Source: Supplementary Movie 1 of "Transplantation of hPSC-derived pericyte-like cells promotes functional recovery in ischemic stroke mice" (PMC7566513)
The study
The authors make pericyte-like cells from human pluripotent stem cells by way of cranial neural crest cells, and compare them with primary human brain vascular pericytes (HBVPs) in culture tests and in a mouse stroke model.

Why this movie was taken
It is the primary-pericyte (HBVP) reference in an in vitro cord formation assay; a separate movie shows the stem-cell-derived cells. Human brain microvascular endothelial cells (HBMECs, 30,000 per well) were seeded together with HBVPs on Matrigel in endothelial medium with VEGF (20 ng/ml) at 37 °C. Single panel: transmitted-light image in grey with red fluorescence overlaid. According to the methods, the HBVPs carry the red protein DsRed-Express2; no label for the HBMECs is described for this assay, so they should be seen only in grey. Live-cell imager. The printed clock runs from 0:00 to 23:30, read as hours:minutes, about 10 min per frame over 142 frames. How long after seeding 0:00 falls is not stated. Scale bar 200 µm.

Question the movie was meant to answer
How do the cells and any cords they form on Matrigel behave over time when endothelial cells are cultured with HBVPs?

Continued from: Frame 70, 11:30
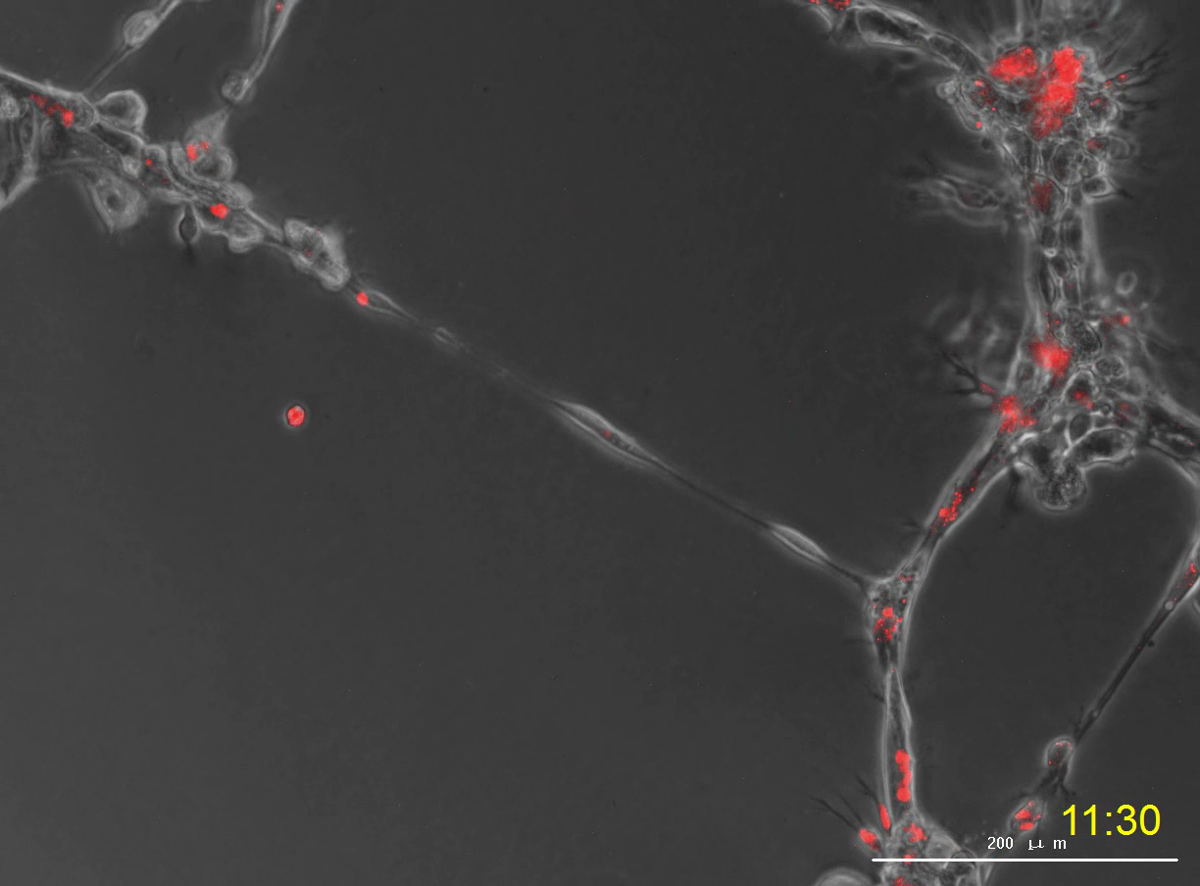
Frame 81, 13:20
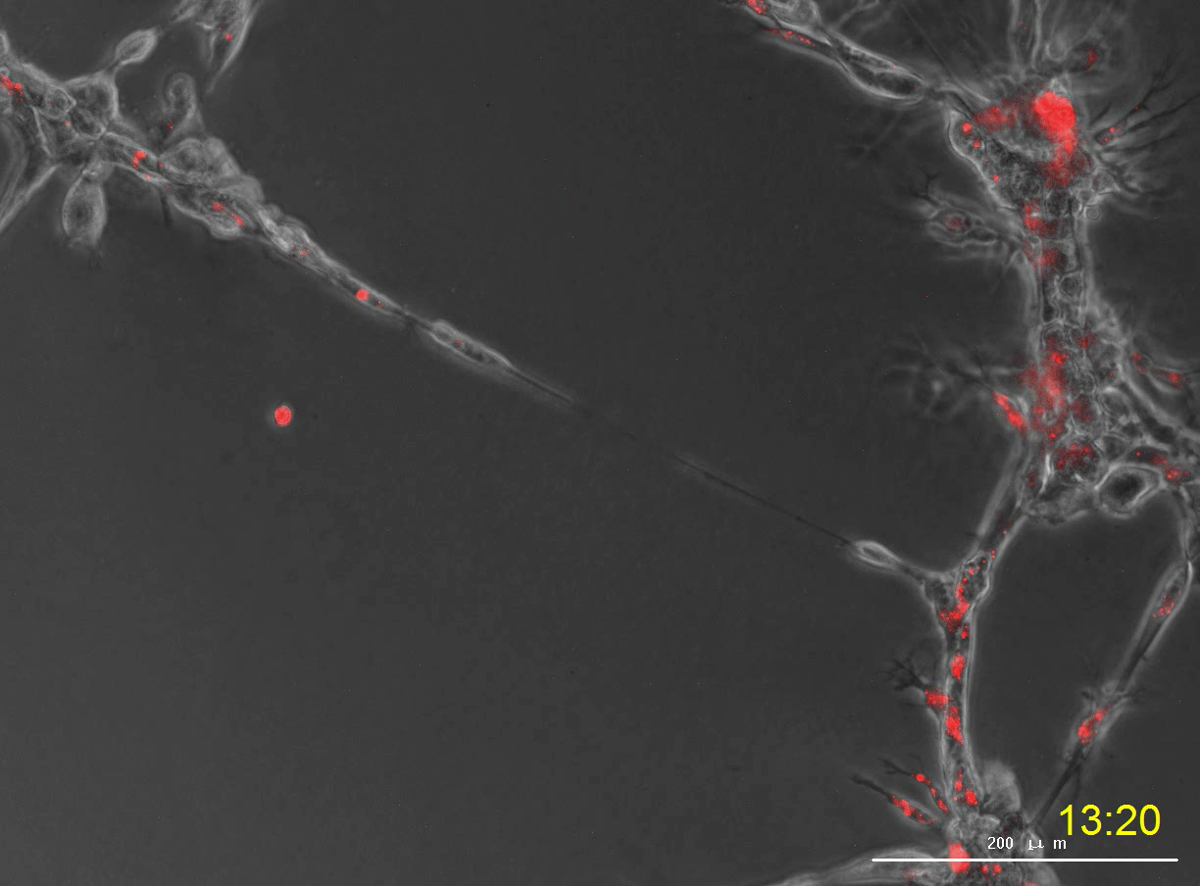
The cells are shifting the long left cord's weak point rather than rebuilding it. Its middle spindle-shaped cell travels about 100 µm toward the upper-left node, filling the earlier thin stretch, while the lower spindle is carried off with the central junction. The cord between them fades to a thread that is no longer continuously visible by 13:20. Active migration probably adds to junctional tension, though complete rupture is uncertain.

HBVPs populate the stronger cord: DsRed granules descend from the right node to the central junction while the lower HBVPs spread upward, some sending branched processes into the gel. These opposing movements cannot come from simple shared traction.

On the right-hand bridge, the rounded HBVP hardly moves before 12:30. Its DsRed-positive neighbour comes up from below instead, covering about 30 µm, meets it by 12:50 and merges with it by 13:10 into one elongated, branched body, so repopulation resumes. Lobed cells beneath the right node and along the upper-left node are also drawn back into smoother borders, weakening my suggestion of early damage. The isolated HBVP stays round.

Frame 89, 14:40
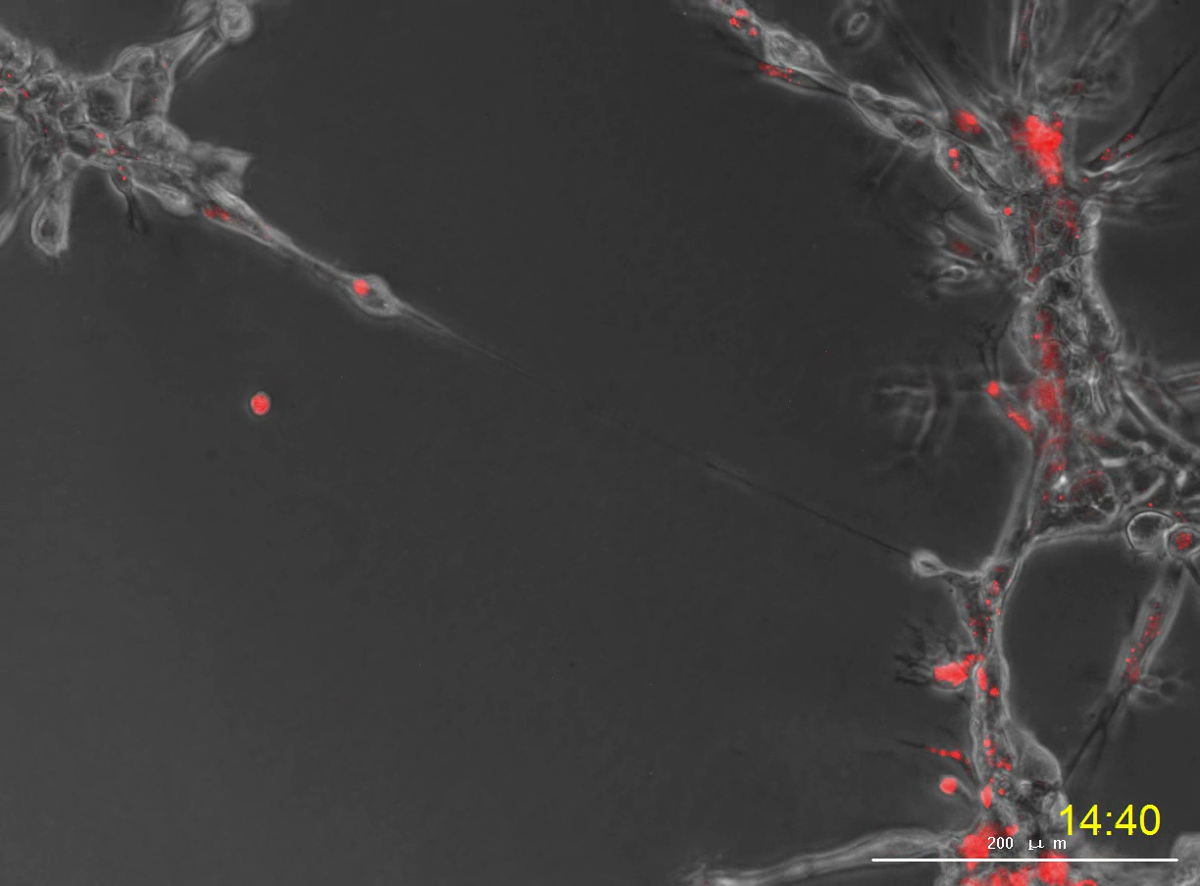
The cells keep stretching the long left cord, which thins without parting. The middle spindle travels another 65 µm or so to the DsRed granule nearer the upper-left node and thickens there, while the opposite spindle rounds up as the central junction shifts away. The cord between them fades almost from view, but a very faint, straight thread still spans the gap at 14:20-14:40 and neither end recoils, so tension is probably still carried across it. The isolated round HBVP drifts slowly with the left side, probably carried by the gel rather than crawling.

On the lower central cord, DsRed gathers after 13:30 at the base of a spiky HBVP and forms a wedge-shaped body beside the cord. Its branched tips hold position while the cord moves away, suggesting adhesion to the matrix; below, another HBVP shortens its long process and rounds up. HBVPs are thus also gripping matrix outside the cords.

On the right-hand bridge, the HBVP's bright clump disperses into granules extending upward, consistent with elongation, but the lower end is still a thread.

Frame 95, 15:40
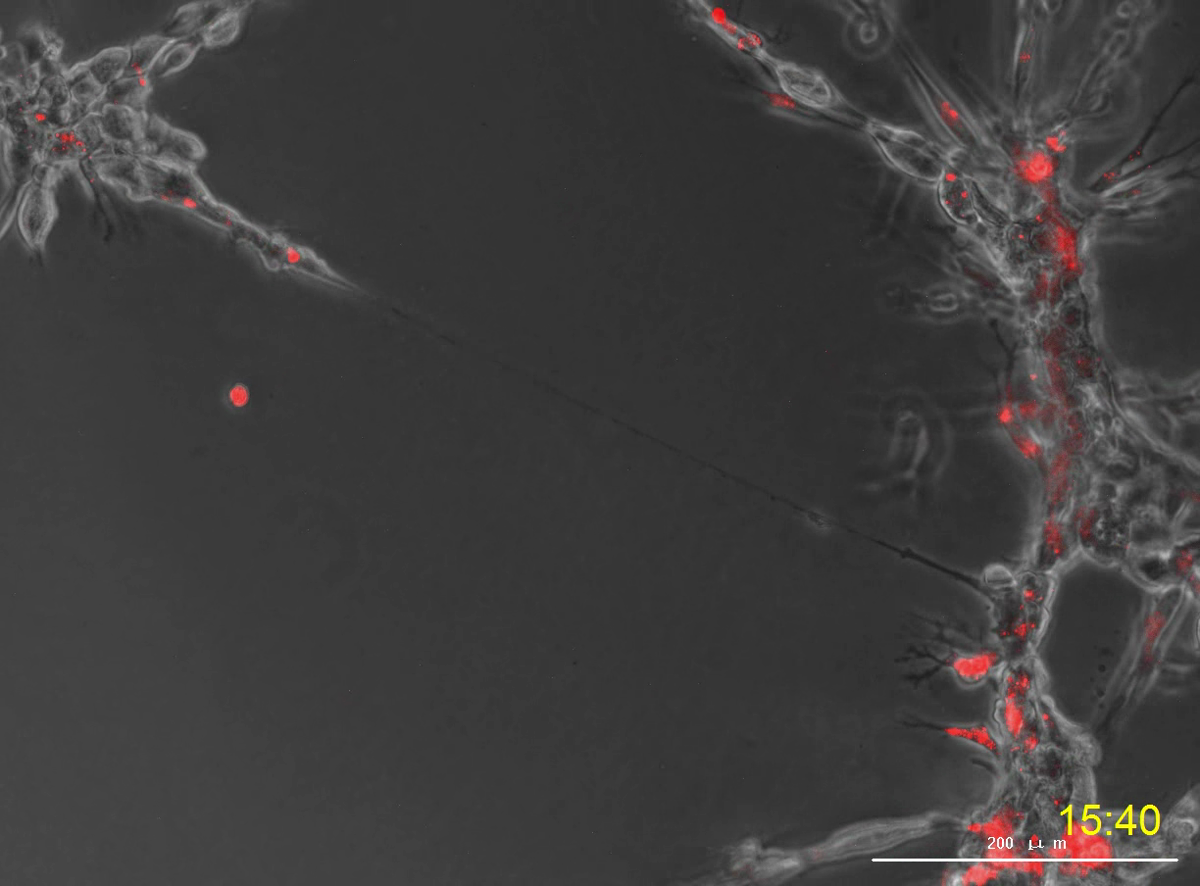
The cells still hold the long left cord as one fine strand, which is clearly continuous from 14:50 and was hard to follow before, probably because of focus. Its ends keep separating, the left spindle drawing about 55 µm toward the upper-left node and the central junction about 50 µm the other way, so the bridge lengthens by roughly 100 µm. A small bead on it travels with the junction, which suggests towing. The strand could be a stretched cell process or tension-aligned matrix.

On the lower cord, the rounded HBVP disappears as a separate body around 15:20, while DsRed fills the spiky process above it into a second wedge. The pericyte has probably respread or merged there. The first wedge's branched tips stay put as the cord moves away, supporting matrix anchorage.

HBVPs in the right node's bright cluster also spread down the cord, and contraction narrows the neighbouring loop. The isolated HBVP drifts but stays round.

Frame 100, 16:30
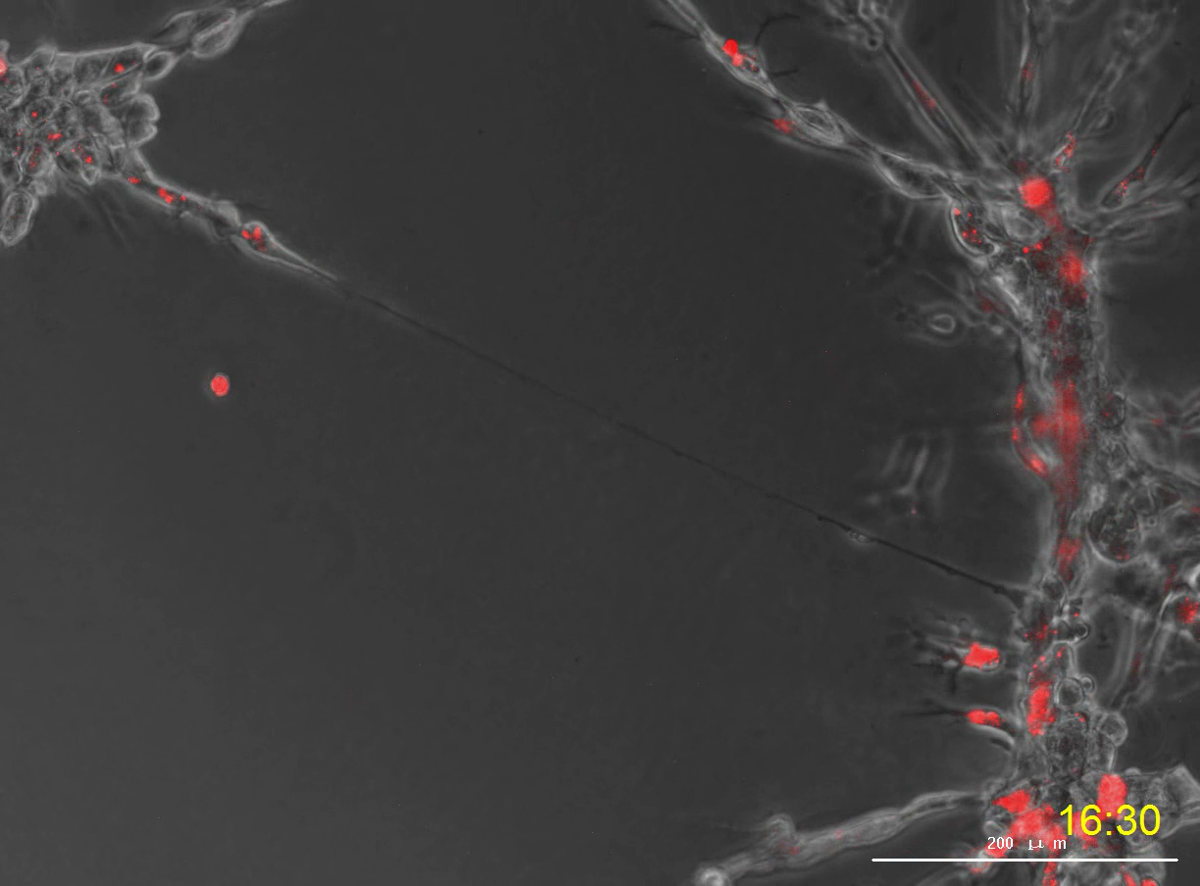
The pericyte-bearing right-hand column is now shortening from both ends. Its upper DsRed cluster moves down while the lower node rises, bringing them about 35 µm closer, which reverses the lower node's earlier descent. Contraction along the cord is the likely cause. The loop beside its lower half narrows, and rounded cells bulge along the loop's edge from about 16:10, probably crowded or losing adhesion; death is not evident.

The column also shifts away from its two side HBVPs. The first hardly moves, so a gap opens between its body and the cord, strengthening the case for matrix anchorage. The second draws its DsRed into a compact body toward the cord, leaving a thin process behind.

The long left strand stays continuous as its ends separate by roughly another 50 µm. Its bead travels toward the column at least as far as the attachment does, consistent with towing. The isolated HBVP drifts leftward with the left spindle, but about half as far, and stays round, as expected if carried by deforming gel.

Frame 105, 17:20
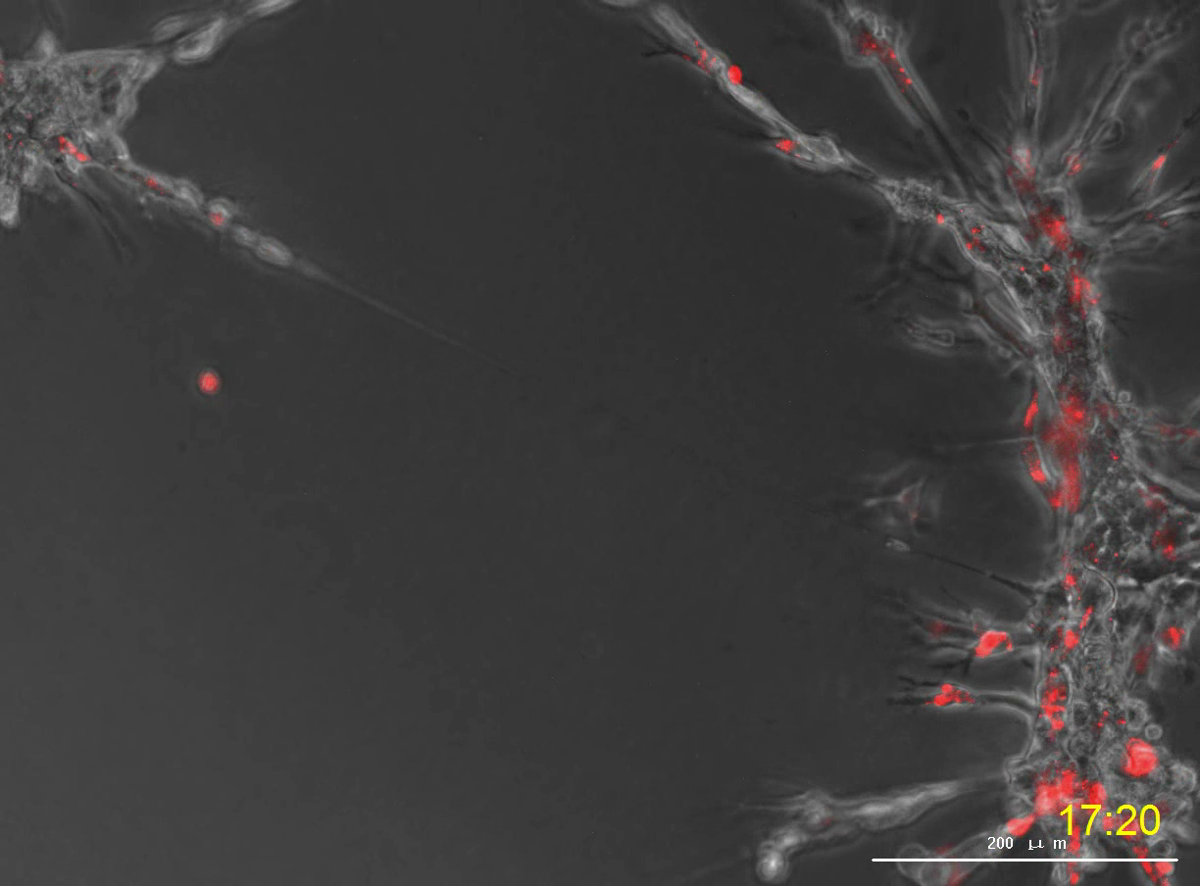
The cells keep contracting toward the two ends of the long left bridge, and its middle drops from view between 16:30 and 16:40. That drop coincides with a change of focus, neither end snaps back, and a trace several times fainter persists along its line to 17:20, so rupture is not shown. The left spindle is drawn about 25 µm toward its node, while the strand's bead creeps steadily the other way, at least twice as far as its attachment on the column. The remaining stub is therefore shortening, which fits a slackening process being retracted, or the bead sliding along it.

The second side HBVP reverses: its DsRed leaves the cord-side base, briefly splits into two, and advances about 25 µm toward the branched tips while a stalk still reaches the cord. As the cord moves away, this probably combines crawling with anchorage. The first HBVP stays nearly in place.

The column's upper DsRed cluster elongates downward as the lower node rises, and cells crowd into the neighbouring gaps. The upper-left node's lobed cells flatten into a taut, concave edge, so their rounding was again reversible, although softer focus may exaggerate the smoothing.

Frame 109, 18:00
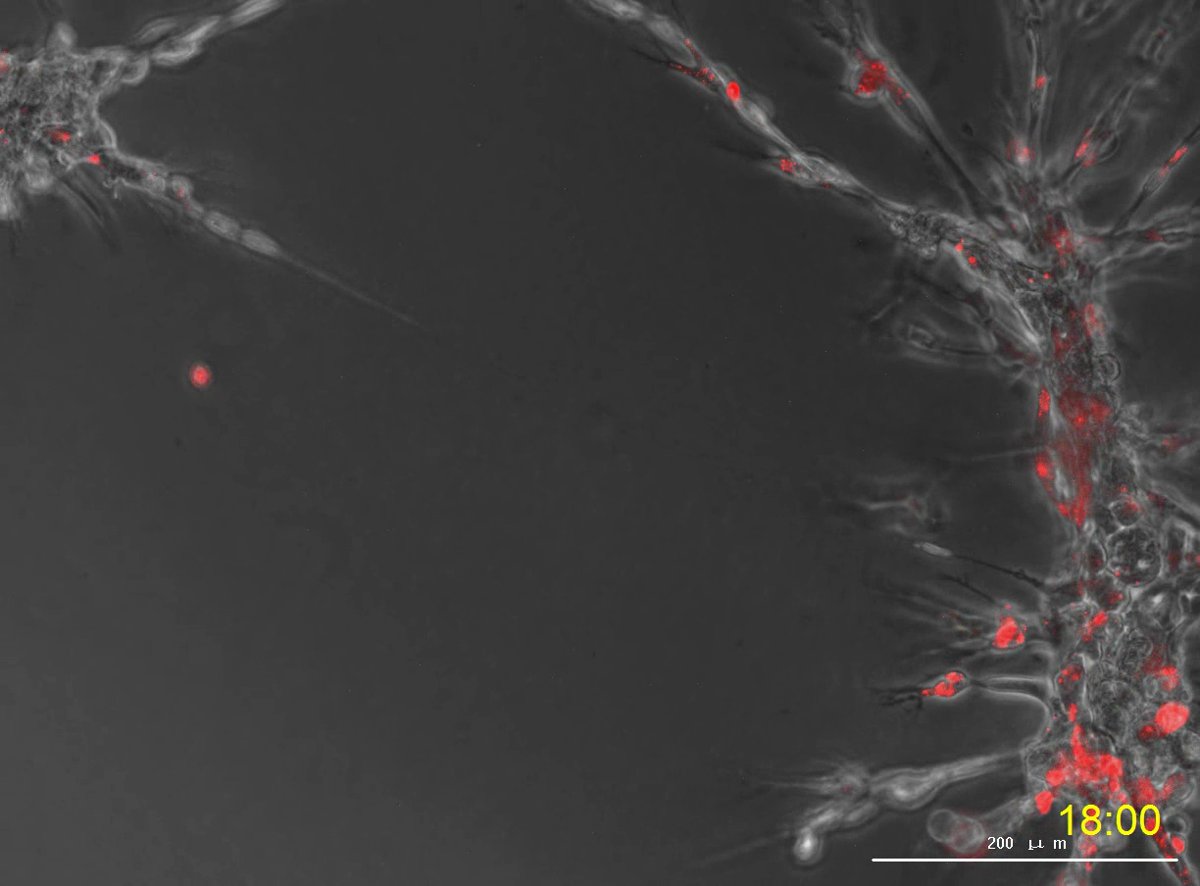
The cells are gathering the column into a broad, crowded aggregate. The lower node and its large DsRed-positive body rise by roughly 25 µm, while DsRed at the upper cluster's lower edge extends about 10 µm downward. Rounded cells pack the loops beside the column, including a large lobed profile that is probably a cell cluster rather than a lumen. Contraction also draws in the side branches: the lower node's leftward branch follows the node and bulges mid-length, consistent with cell bodies collecting there.

The two side HBVPs respond differently. The first now shifts about 15 µm with the column and compacts, so its anchorage is yielding. The second stays with its branched tips as the cord pulls away, and its stalk thins beside the body, as expected if matrix grip resists traction.

Both ends of the long left bridge keep shortening: the left tail draws in, and the bead approaches the column faster than its attachment moves. The strand's middle is at the limit of detection, so separation followed by slow retraction is possible but not shown.

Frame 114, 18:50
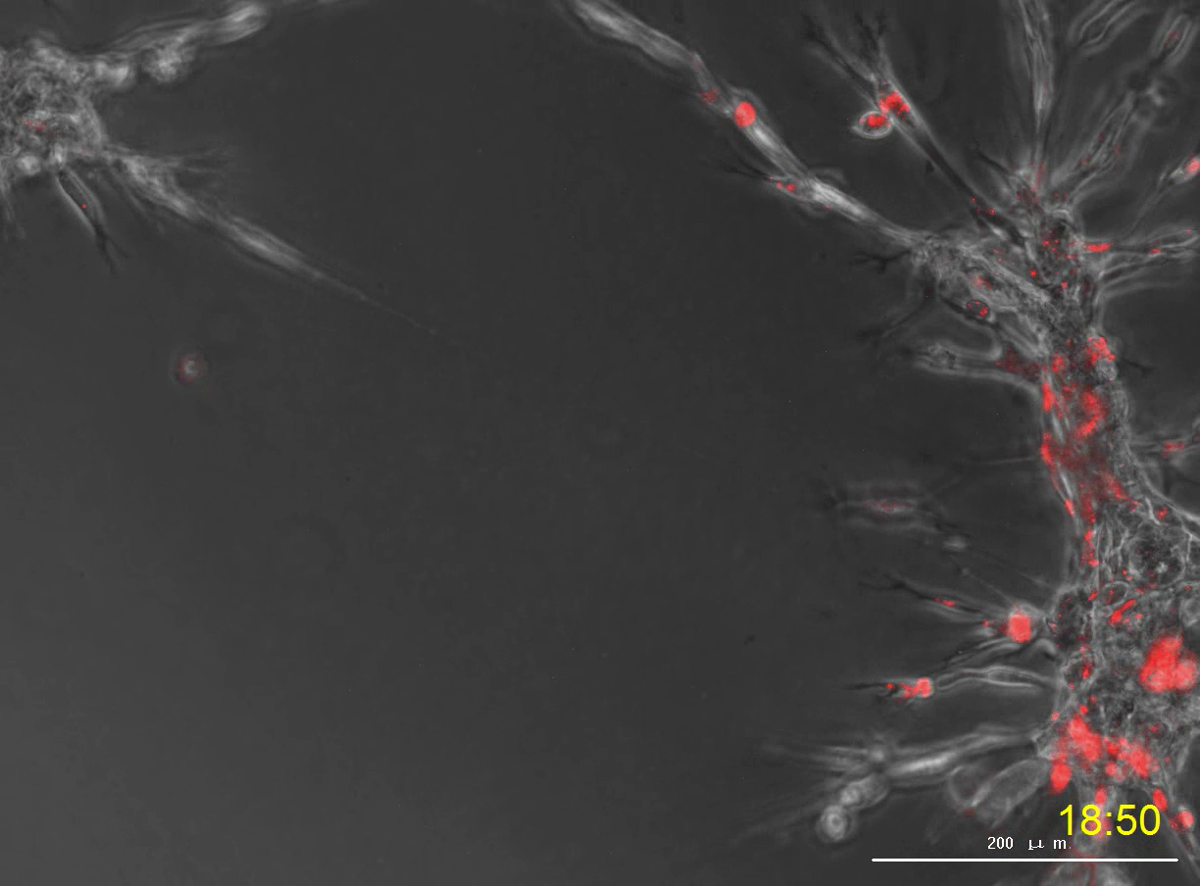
The cells keep compacting the column while pericytes rearrange inside and beside it. The lower node rises by about 15-20 µm, but the large DsRed-positive body beside it climbs roughly 35 µm and joins its neighbour in one lobed cluster. Contraction therefore probably combines with HBVP migration or aggregation. From the upper cluster, DsRed granules string downward in a narrow file, as expected of pericytes extending along the cord.

The side HBVPs diverge again. The first rounds up and follows the column, leaving granules in its process; the second moves about 17 µm outward, against traction, which favours active crawling. Above them, a pale cell with faint DsRed lengthens into a spindle away from the cord, so a third HBVP is probably gripping matrix. On an upper branch, an HBVP bulges out as two DsRed-positive bodies from 18:30; division is possible but unproven.

The left tail stops shortening, and its beaded cells smooth into a slender spindle, so its retraction was not continuous. The isolated HBVP stays round; its flickering signal reflects focus.

